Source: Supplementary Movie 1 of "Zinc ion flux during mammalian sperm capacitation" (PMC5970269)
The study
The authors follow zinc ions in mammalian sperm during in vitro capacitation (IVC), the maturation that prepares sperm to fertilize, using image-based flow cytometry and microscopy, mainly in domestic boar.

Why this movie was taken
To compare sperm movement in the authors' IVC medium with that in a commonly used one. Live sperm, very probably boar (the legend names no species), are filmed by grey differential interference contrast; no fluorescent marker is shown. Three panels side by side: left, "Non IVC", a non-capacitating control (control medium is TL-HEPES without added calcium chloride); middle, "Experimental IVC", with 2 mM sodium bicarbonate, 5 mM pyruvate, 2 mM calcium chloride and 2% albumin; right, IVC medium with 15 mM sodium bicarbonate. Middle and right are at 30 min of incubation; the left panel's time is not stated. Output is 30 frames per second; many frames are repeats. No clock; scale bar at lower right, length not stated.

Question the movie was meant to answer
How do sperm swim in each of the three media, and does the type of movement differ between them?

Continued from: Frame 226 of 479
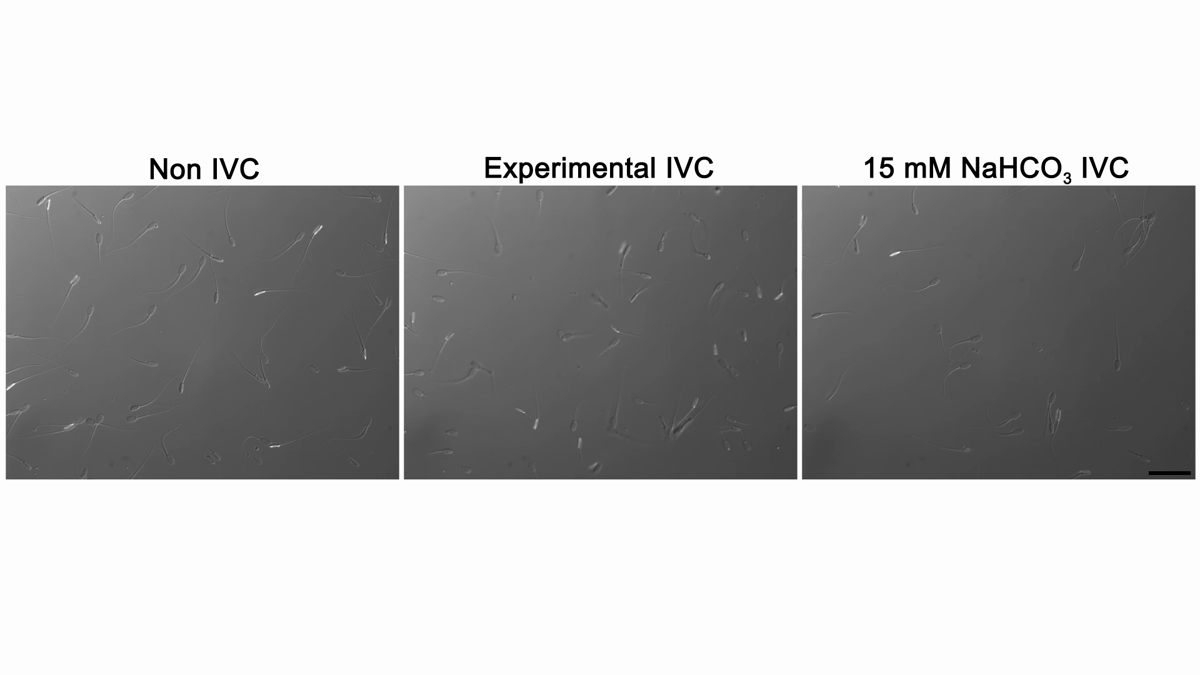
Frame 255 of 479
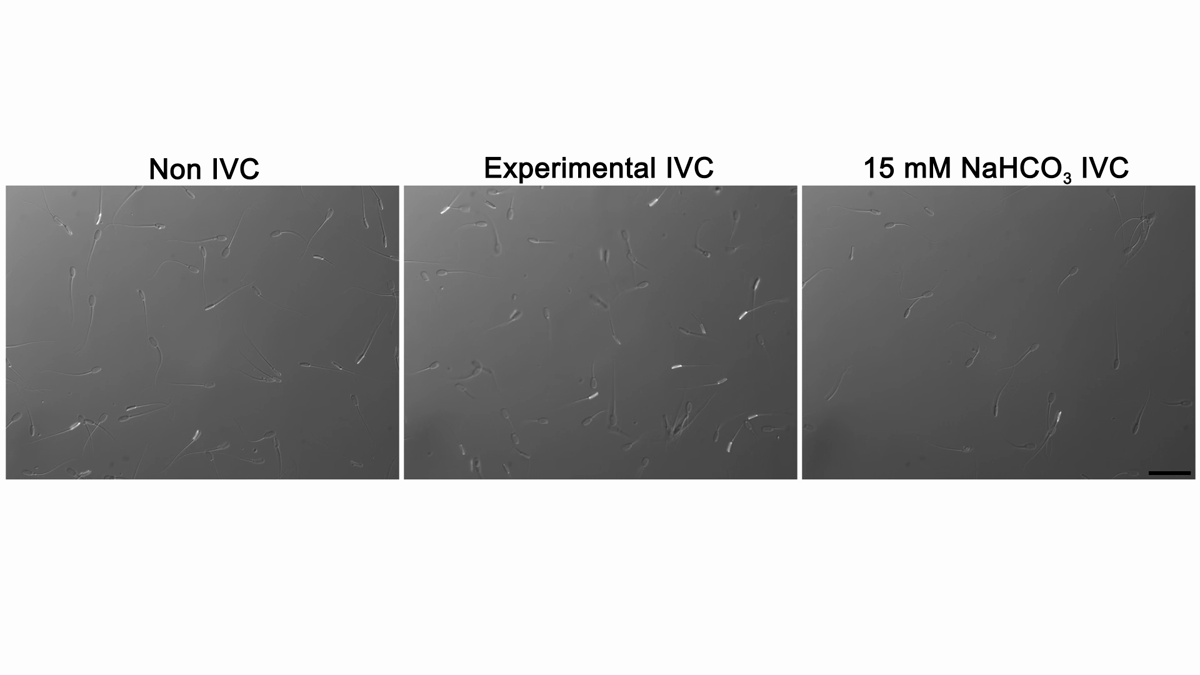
Sperm in 2 mM bicarbonate are still making headway past a small immobile minority. Over about 1 s of playback, free heads move on while the fanned cluster and several single cells, including one behind a straight tail, stay put. Several swimmers with bright, narrow heads now show clear, moderately curved tails. In most, however, only the base of the tail is sharp and the rest fades, even when the head is in focus. Stationary sperm in the same field show long stretches of tail, and so do slow control sperm, so fast beating that blurs within each exposure is the likelier cause; tails tilting out of focus may add to it.

In control medium, one head barely moves while its tail swings from one side to another, so the cell probably pivots on an anchor as dynein keeps bending the flagellum. A neighbour brightens and dims in place, while others drift.

In 15 mM bicarbonate, the bright stationary sperm and two attached companions stay together, and one of these still bends and swings its tail. The anchored cell beside the upper group sweeps through more than half a turn, again in the same sense. Adhesion thus holds cells whose axonemes are clearly working.

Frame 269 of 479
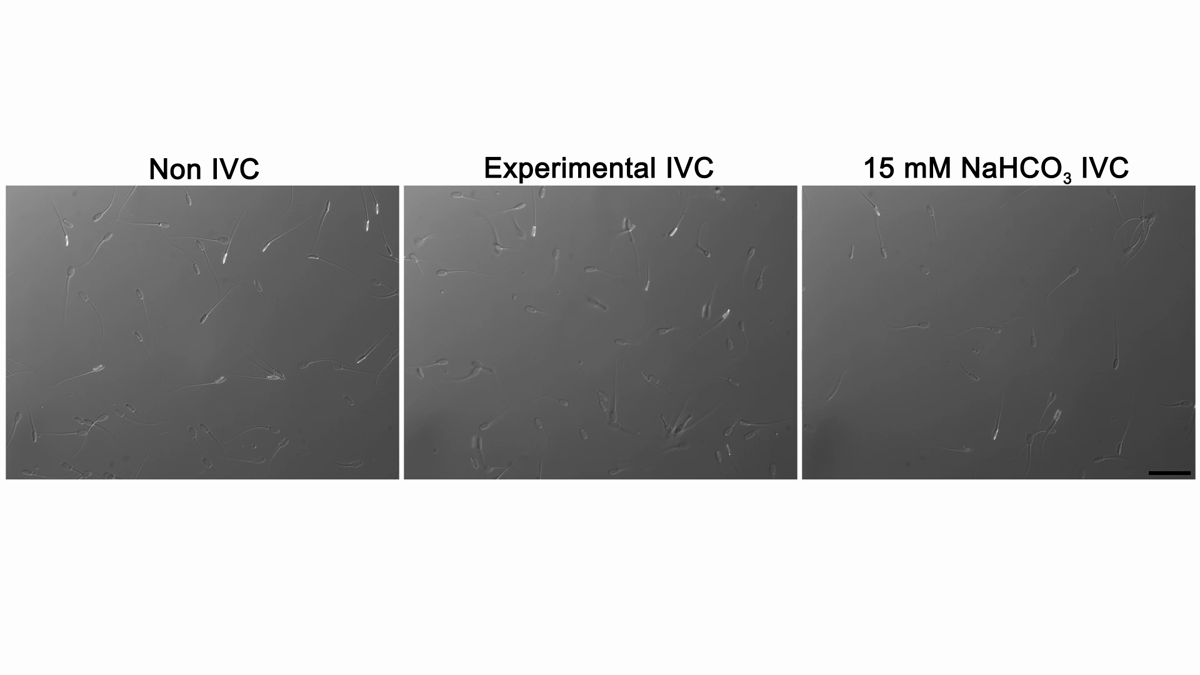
Control sperm can swim head-first, only slowly. One mid-field cell can be followed for most of about 0.5 s of playback: its head advances roughly one head length, with the tail trailing behind in a gentle curve. This supports small net thrust from a shallow beat rather than attachment. A neighbour's head brightens almost in place, so it probably rocks or rolls, and a near-loop near the lower edge could again be overlapping tails.

In 2 mM bicarbonate, free heads shift by about two-thirds of a head length in each tenth of a second, more than twice the control value, so faster travel explains why they are hard to match over longer gaps. The anchored minority is mixed: one head stays put as its tail changes shape, so dynein is working, whereas another keeps nearly the same curve and is probably stalled or dead.

In 15 mM bicarbonate, swimmers appear and leave around the upper group and a straight-tailed sperm. The anchored cell beside the group stops turning for now, though its tail still changes from straight to S-shaped, so its rotation is not fixed but depends on how it beats at the time. Some free cells again carry C-shaped tails.

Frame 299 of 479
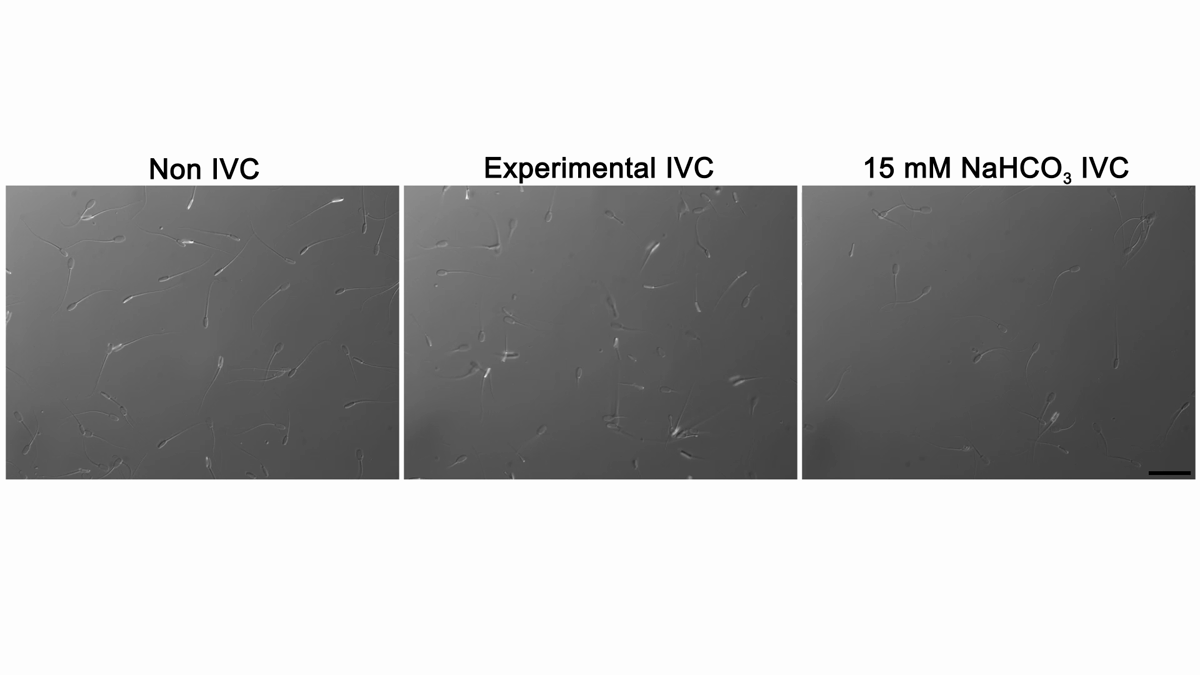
Sperm in 2 mM bicarbonate keep travelling, and one now gives a clear path. Its head advances about five head lengths over 0.9 s of playback, trailing a gently curved flagellum and turning from faint to bright and back, as expected of a cell that rolls while it swims. It passes close beside a stationary sperm with an arched tail without being held, so near contact need not stop a swimmer. Several bright heads later gather around the same stationary cell, so anchored cells are probably obstacles that swimmers bump into or skirt. The fanned cluster and two other single cells barely change, favouring weak or dead sperm.

Control sperm have mostly taken new places over the full second, with gently curved flagella. The near-loop has gone, so it was a passing overlap or transient bend. In 15 mM bicarbonate, the upper group, the straight-tailed cell and the bright stationary sperm with its companions remain, while free neighbours have changed. The anchored cell beside the group still flexes its tail without turning.

Travel is thus common to all three media; the followed 2 mM cell goes forward behind a shallow beat, not whip-like bends.

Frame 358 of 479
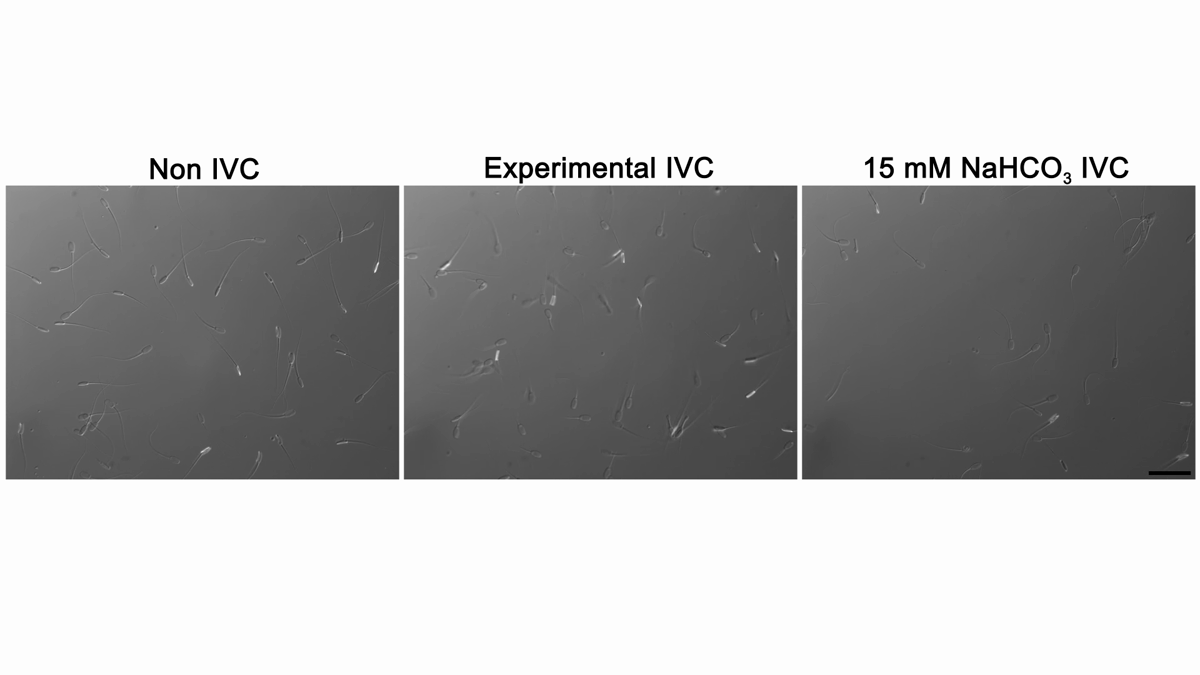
Free sperm in 2 mM bicarbonate keep moving among a fixed group of anchored or weak cells. Over about 2 s of playback, bright heads appear beside the stationary, arched-tail sperm, are gone within a fraction of a second, and another is there at the end, supporting repeated bumping or close passage rather than lasting capture. Mid-field contacts also form and loosen. The fanned cluster and its straight-tailed neighbour barely change, so those cells generate little visible force.

Control sperm creep rather than dash: followed from image to image, free heads shift only about a quarter of a head length per tenth of a second behind straight or gently curved tails, and a mid-field bundle of sperm keeps its place. In 15 mM bicarbonate, the upper group, the straight-tailed cell, the bright stationary sperm and at least one long-tailed cell at the lower edge of the free area remain, while others change. The cell anchored beside the group resumes turning and completes about one circle, its tail bending strongly as it goes. Stationary cells thus form a large share of this sparse population, perhaps through adhesion, damage or sampling, but some of them are beating hard; bicarbonate itself need not be the cause of their staying put.

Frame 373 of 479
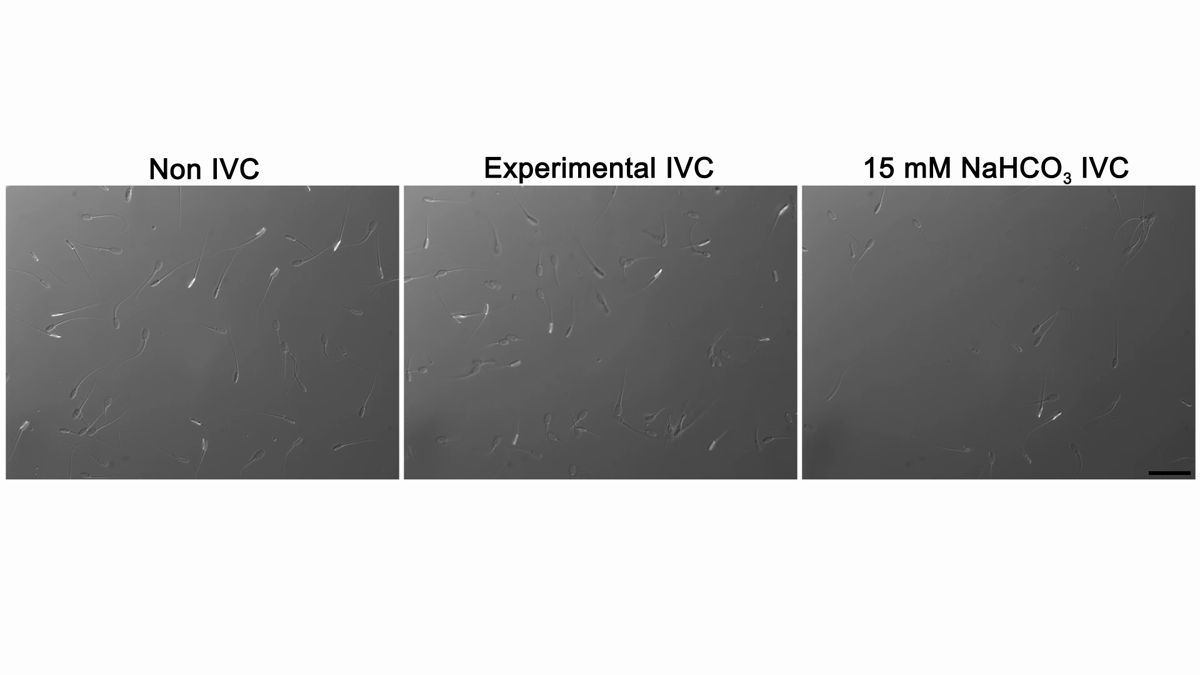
Sperm in 2 mM bicarbonate travel past and briefly crowd the stationary cells, while many control sperm work almost in place. Over about 0.5 s of playback, free heads in 2 mM turn over repeatedly, but the fanned cluster and its straight-tailed neighbour barely change. A stationary hook-tailed sperm keeps nearly the same bend through most of the interval, so its curve is probably a stalled shape rather than hyperactivation. Elsewhere, several sperm gather around one spot and their outlines end as a near-loop; this could be one tightly bent flagellum, but crossing tails and a collision fit equally well.

In control medium, two neighbouring heads turn from faint to bright with little displacement, and several others also hold position, probably rocking under beating flagella.

In 15 mM bicarbonate, the upper group and straight-tailed cell persist, while mid-field heads are replaced by a roughly parallel pair. The cell anchored beside the group swings its tail by about a quarter turn, in the same sense as before, so this one sperm keeps up an uneven stroke that the stationary hook-tailed cell in 2 mM lacks.

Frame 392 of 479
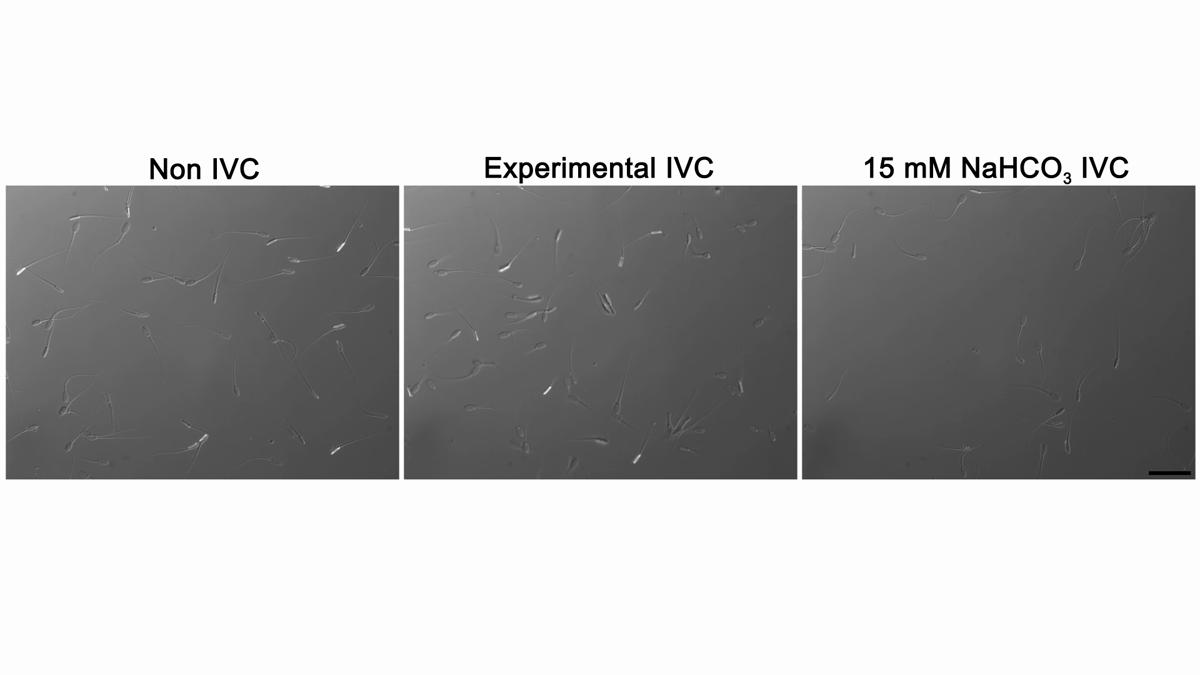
Control sperm show how rolling and slow progress go together. One mid-field cell advances roughly one head length over about 0.6 s of playback, its head repeatedly turning from faint to bright and its tail trailing in a gentle curve, so its dynein-driven beat yields little net thrust. A neighbour flashes similarly while its head gains almost no ground, probably rocking on an anchor. Two cells lying nearly end to end keep much the same straight outline, so they are probably immotile.

In 2 mM bicarbonate, the earlier near-loop has gone, favouring a collision or transient bend over a fixed curl. Elsewhere, free heads gather in about 0.3 s into a loose crowd with crossing outlines; chance encounters among swimmers could do this, and stickiness need not be involved. The fanned cluster and the stationary arched-tail cell barely change.

In 15 mM bicarbonate, the parallel pair has left, while the upper group and straight-tailed sperm remain. The anchored cell beside the group holds its heading for now with its tail still flexing. Some free sperm carry broadly curved tails, one strongly hooked, as in earlier images from this medium.

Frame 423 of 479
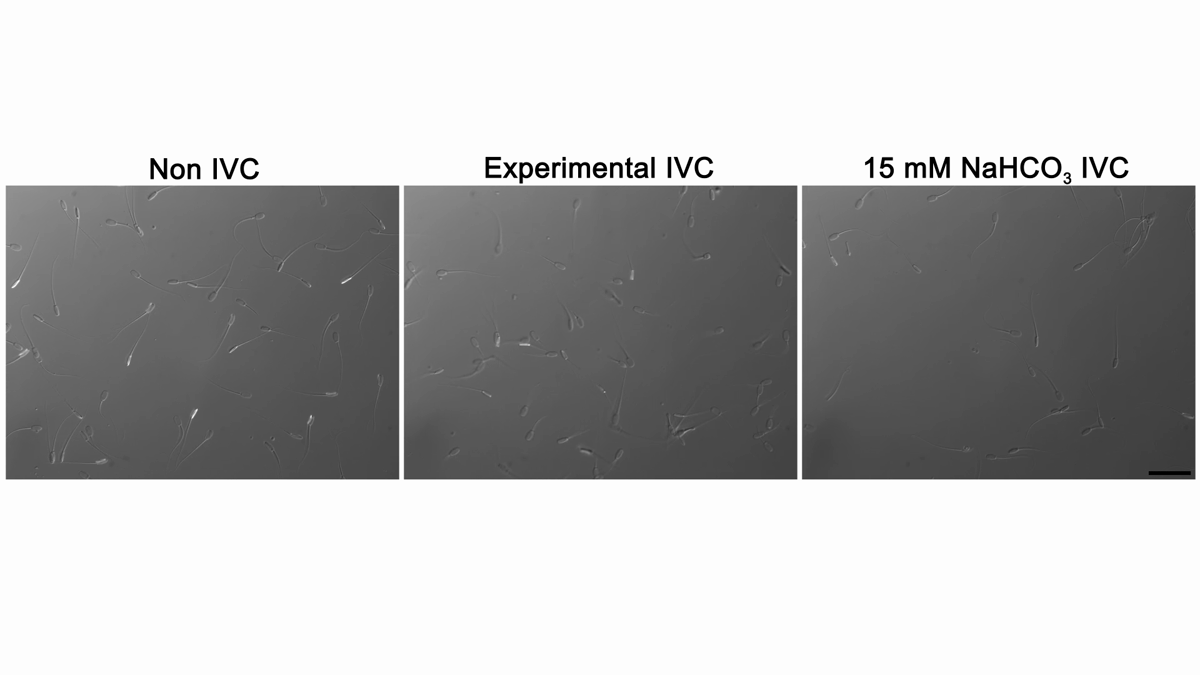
Control sperm steer as well as creep. Over about 1 s of playback, two neighbouring mid-field cells can be followed: one head stays almost fixed while its tail swings round by roughly a quarter turn, and the other advances only one or two head lengths while turning by a similar amount. Both turn in the same sense, which fits a chiral, slightly asymmetric beat near a surface, though head anchoring would also let the first pivot. Their tails stay gently curved for most of the turn, so steering here does not need hyperactivated bends. The two end-to-end sperm I called immotile have drifted by about a head length, one brightening on the way, so they are probably weakly motile.

In 2 mM bicarbonate, the loose crowd has thinned and rearranged, favouring passing encounters over clumping, while the fanned cluster persists.

In 15 mM, the upper group and straight-tailed cell stay put. One free mid-field sperm, by contrast, goes from a hooked tail to a straight one and back twice within about 0.4 s while turning sharply. These are repeated deep bends on a single followed cell, as hyperactivation would produce, though one cell over a few images cannot show a switch.

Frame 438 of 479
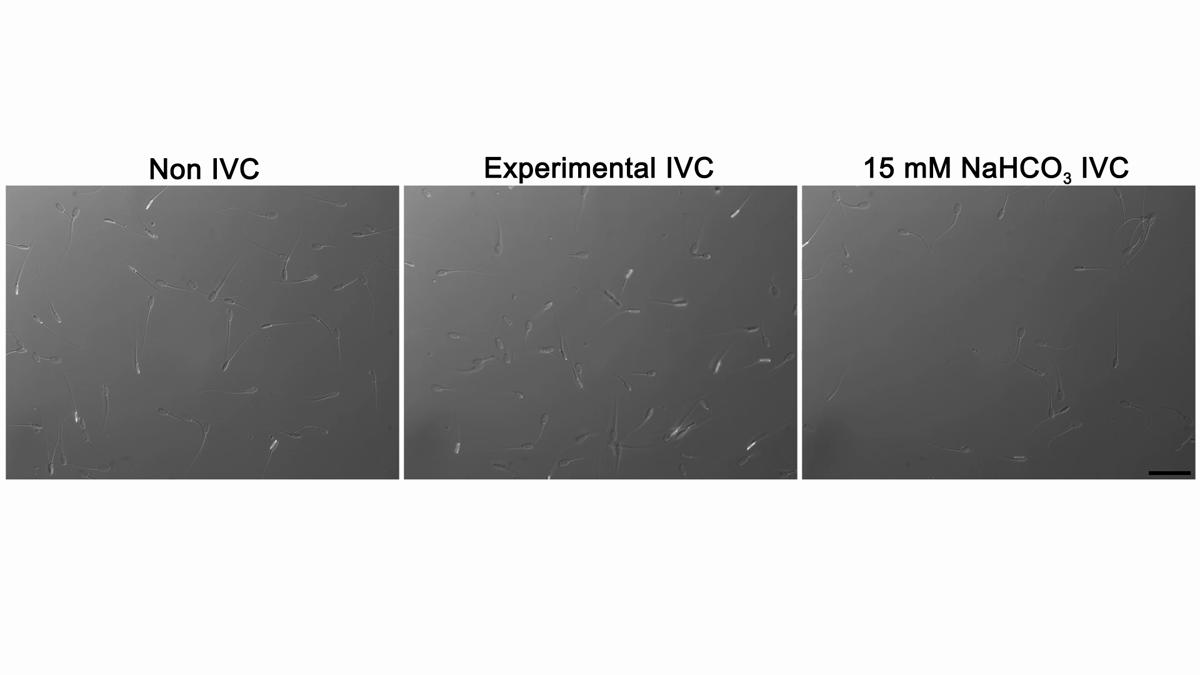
Control sperm are mostly pushing against very little net travel. Over about 0.5 s of playback, two mid-field pairs lie head to tail, pointing in opposite directions with overlapping flagella. In one pair both heads gain about a head length or less as they dim or brighten and the joint outline swings slightly. In the other, one head stays put while its partner swims head-first away by about one and a half head lengths, its tail swinging round behind it. Each member can be traced back as a separate turning cell, so the shared sense of turning is not an artefact of crossing tails, and this partner still turns the same way. A nearby head stays nearly fixed ahead of a trailing flagellum, probably anchored or generating weak thrust.

In 2 mM bicarbonate, the mid-field row of heads breaks up and others meet in a new contact, while the hook-tailed and straight-tailed sperm hardly change. In 15 mM, the upper group and straight-tailed cell persist as a left-edge cluster leaves, and free mid-field cells still show strongly arched tails. Travel remains most frequent in 2 mM, deep bending most apparent in 15 mM.

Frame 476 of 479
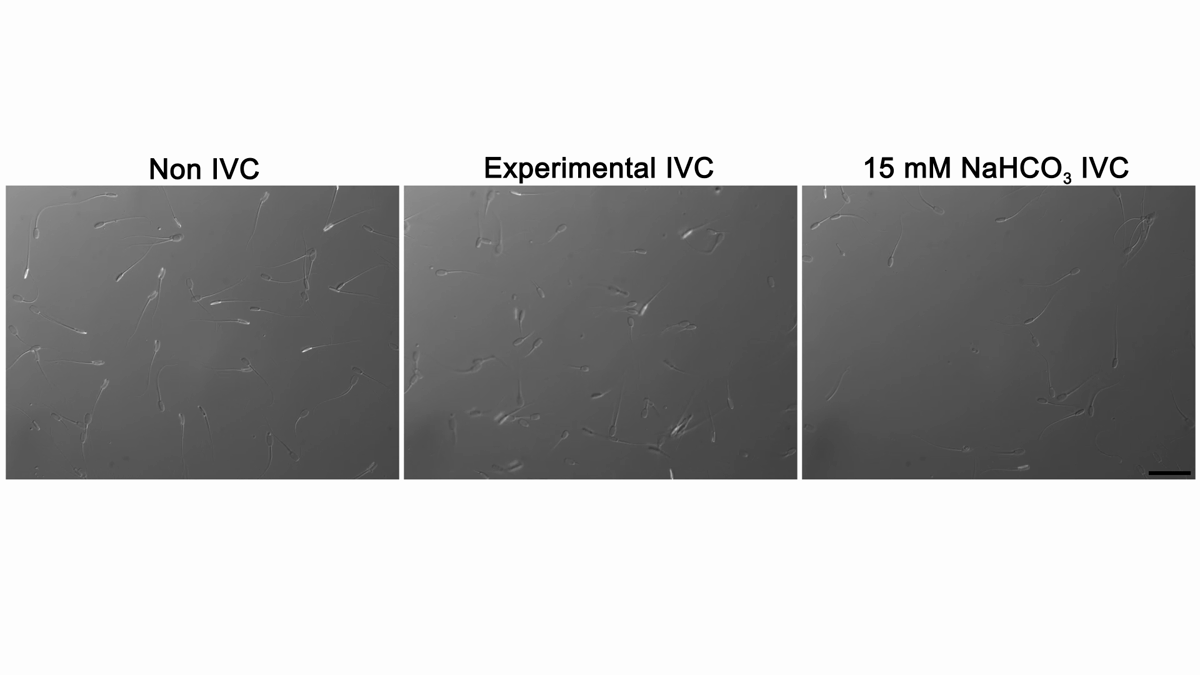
Control sperm convert flagellar bending into slow, uneven progress to the end. Over about 1.3 s of playback, one overlapping mid-field pair comes apart and its members go on separately. Another mid-field sperm probably creeps forward about one head length in the latter half, its head turning from faint to bright as its curved tail straightens, which fits rolling with weak dynein-driven thrust. Below it, a cell with an almost fixed head alternates between a straight and a deeply hooked tail several times in about half a second, always bending to the same side. Repeated asymmetric bending therefore also occurs without capacitating medium, here in a cell that is probably held by its head.

In 2 mM bicarbonate, free heads move on and regroup, while the fanned cluster and the straight-tailed sperm beside it barely change. A strongly bent, almost closed outline appears late near the upper edge, where the stationary hook-tailed sperm lies, so a swimmer crossing that cell probably makes it.

In 15 mM bicarbonate, free sperm enter the upper area as the group and straight-tailed cell persist, and the anchored cell beside the group swings through about half a turn. Overall, travel is greatest in 2 mM and stationary cells weigh most in sparse 15 mM, but adhesion, albumin and sampling remain alternatives to bicarbonate-cAMP signalling, and zinc's part is untested here.

